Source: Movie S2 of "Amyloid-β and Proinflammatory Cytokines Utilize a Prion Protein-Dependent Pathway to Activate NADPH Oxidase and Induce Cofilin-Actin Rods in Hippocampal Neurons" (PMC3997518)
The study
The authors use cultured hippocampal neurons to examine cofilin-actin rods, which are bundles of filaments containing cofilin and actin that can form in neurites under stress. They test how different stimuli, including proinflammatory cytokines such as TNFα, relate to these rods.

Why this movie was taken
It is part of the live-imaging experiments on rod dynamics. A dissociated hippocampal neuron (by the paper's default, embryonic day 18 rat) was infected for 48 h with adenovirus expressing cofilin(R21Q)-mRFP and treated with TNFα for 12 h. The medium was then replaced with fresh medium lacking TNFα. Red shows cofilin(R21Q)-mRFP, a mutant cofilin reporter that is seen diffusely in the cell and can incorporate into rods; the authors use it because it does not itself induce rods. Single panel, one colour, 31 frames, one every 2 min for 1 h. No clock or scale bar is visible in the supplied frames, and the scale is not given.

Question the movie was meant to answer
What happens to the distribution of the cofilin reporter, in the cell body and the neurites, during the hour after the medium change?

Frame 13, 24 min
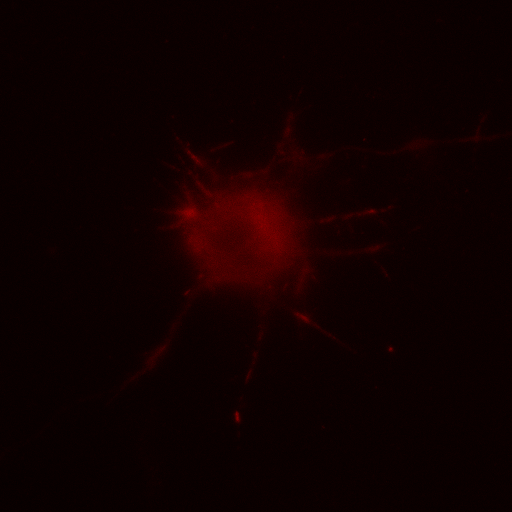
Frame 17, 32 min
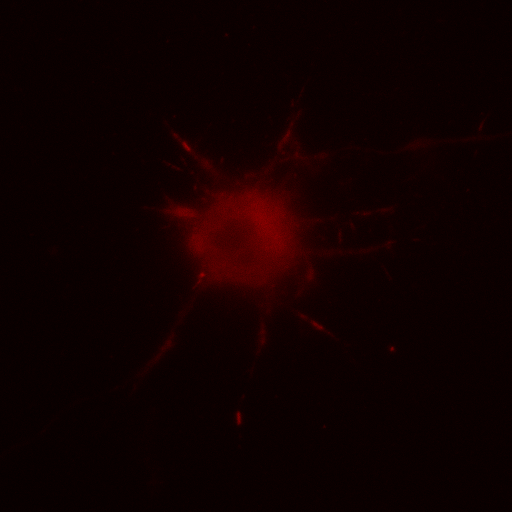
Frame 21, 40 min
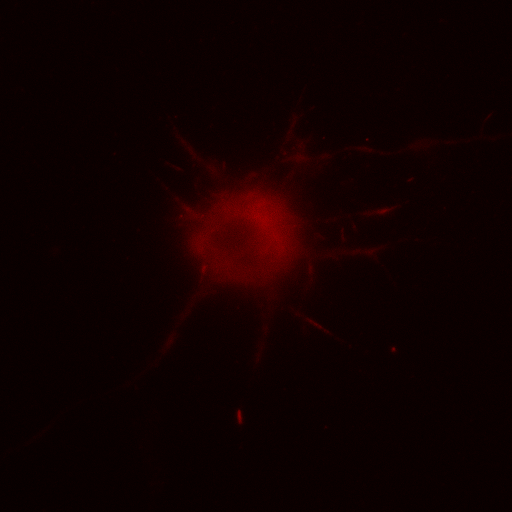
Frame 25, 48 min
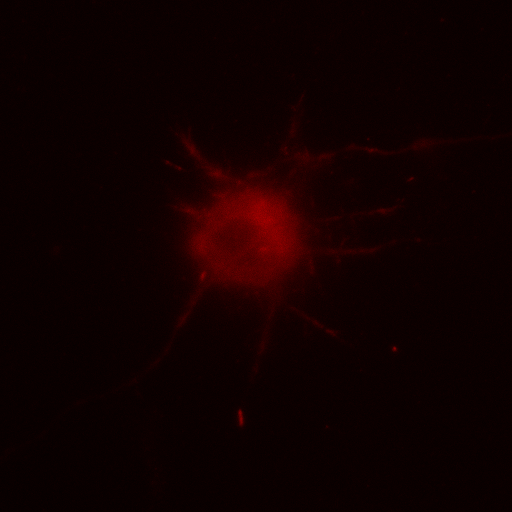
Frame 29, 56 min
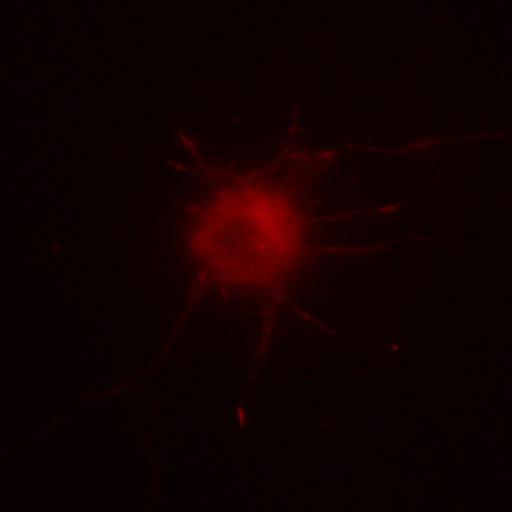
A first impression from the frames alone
One rod-like assembly grows, apparently at both ends, while the shaft inside it empties. Seen: the tip segment stays in place after allowing for slow field drift, sharpens into a tapered rod and roughly doubles in length, mostly after 32 min. The segments just inside it fade, and by 50-60 min the shaft signal ends before reaching it. Established: rods are cofilin-saturated actin bundles, and one spontaneous rod was reported to enlarge after amyloid-β washout. Inference: the rod may capture cofilin-actin released by dissolving neighbours (a ripening-like process), or the distal neurite may be pinched or isolated so its cofilin cannot diffuse back to the soma. Loosening of the bundle or tilting into the focal plane could also lengthen it.

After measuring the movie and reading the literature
One cofilin rod grows while most others fade
In the hour after TNFα was washed off one neuron, a single small cofilin-actin rod near the end of a neurite (1 of 13 bright segments present at the start) doubled in length and fluorescence, while the other 12 faded; where its new material came from is not known.

First, what cannot be tested. There is one rod in one neuron, no frame before TNFα, no actin or membrane marker and no photoactivation. So neither the cause of the growth nor the source of its material is known. The other movie has no washout and cannot show repetition.

What is seen is sound. Rods made under TNFα mostly dissolve in the hour after washout, but one near the end of the shorter lower neurite grows: half-maximum length 9.3 to 19.5 pixels, integrated intensity 4312 to 8207, width steady, no clipping. A second measure gives x1.8. A stationary dot keeps its brightness and drifts sideways with the rod. Tilting or loosening should not nearly double the total signal. Intensity rises from the start and most lengthening follows 32 min. Both ends appear to advance; the last distal step rests on uncertain vertical drift.

Of 13 bright segments present at the start, 12 declined and this one rose. That choice favours decline. Picking regions from the whole movie instead, 4 of 23 others ended higher, and several brightened transiently after washout. Three of those four were tested and kept no fixed lit structure, unlike this rod. It is the only stationary growing rod identified, not the only place that gained signal.

The first reader proposed that dissolving neighbours feed the rod. Timing disfavours direct feeding: the shaft loses 6857 counts by 32 min while the rod gains 1537; later the shaft loses nothing while the rod gains 1864, and no positive lag links them. Transfer through the common pool is not excluded, since the soma brightens. The gap beside the rod was faint from the start and ends near noise, so pinching is unproven; continued gain argues against a sealed compartment.

I favour a rod independent of the washed-out signal, perhaps spontaneous, recruiting soluble cofilin, at about 55%. Spontaneous rods in a later study shrank in imaging, ascribed to bleaching, which counts mildly against it. Lingering local cofilin activation is also possible: Figure 6 shows rod-bearing neurites hold more active cofilin, though neighbouring rods here dissolved.

Figure 7B shows the longer rod, unmarked, beside a legend that almost all rods disappeared. The passages read do not mention growth after washout, and the pooled curve seems not to represent it. The nearest paper, PMC3877059, already plotted one rod enlarging after Aβ washout, in a separate neurite, and presumed it spontaneous. New here are TNFα, the shared neurite, the intensity gain and apparent growth at both ends. This is a second case of a known exception.

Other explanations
1. Local ripening or capture from dissolving neighbours (first reader). The test came out against simple transfer: 0-32 min shaft loses 6857 while rod gains 1537; 32-60 min shaft loses nothing (rises 448) while rod gains 1864. Correlation of shaft loss with rod gain is -0.73 at zero lag and not positive beyond 0.02 at any lag from -6 to +8 min. Smoothed trends with one rod, so weak; indirect transfer through the shared pool is not excluded. About 0.12.
2. Locally persistent cofilin activation in this neurite. Figure 6 shows rod-bearing neurites have more active cofilin outside the rod than other neurites. Its persistence here is untested, and neighbours in the same neurite dissolved. About 0.15; overlaps the best explanation.
3. Pinching or isolation. Gap falls close to noise, but was faint at 0 min, and an isolated rod still gains; the distal process holds only about 90-340 counts including halo. About 0.08 as main cause.
4. Reporter exchange without new polymer. Neurite-rod bleaching half-time about 1 h. May explain early brightening per length, not doubled length. About 0.07 alone.
5. Tilt, loosening, focus. Width steady, peak not falling in proportion, total x1.9, dot stable. About 0.03.
6. Display or gain change. Dot and background stable; below 0.02.

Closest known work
PMC3877059 (opened in passages; its Figure 6D itself not seen): nearest. Same lab, reporter and 1 h washout, with Aβ. One rod enlarged while others in the same neuron but different neurites shrank; plotted, presumed spontaneous. Left as new: TNFα washout, same neurite as dissolving rods, intensity gain as well as size, apparent growth at both ends. n = 1.
PMC10813319 (opened in passages): some rods resist inhibitors and decline like spontaneous rods; bleaching half-time about 1 h. No growth in passages read.
PMC11068216 (opened in passages): rods and neurite degeneration; no growth after washout in passages read.
PMC3997518 (source, opened): some rods grow into persistent ones, with TNFα present.

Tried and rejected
Drift, focus, bleaching, saturation and gain as causes. The claim that all other segments lose signal: narrowed after an unbiased pick found 4 of 23 other regions ending higher. Local transfer by lead-lag: no positive lag. A search for ripening or competition between rods found no report, by titles and abstracts of open papers only.

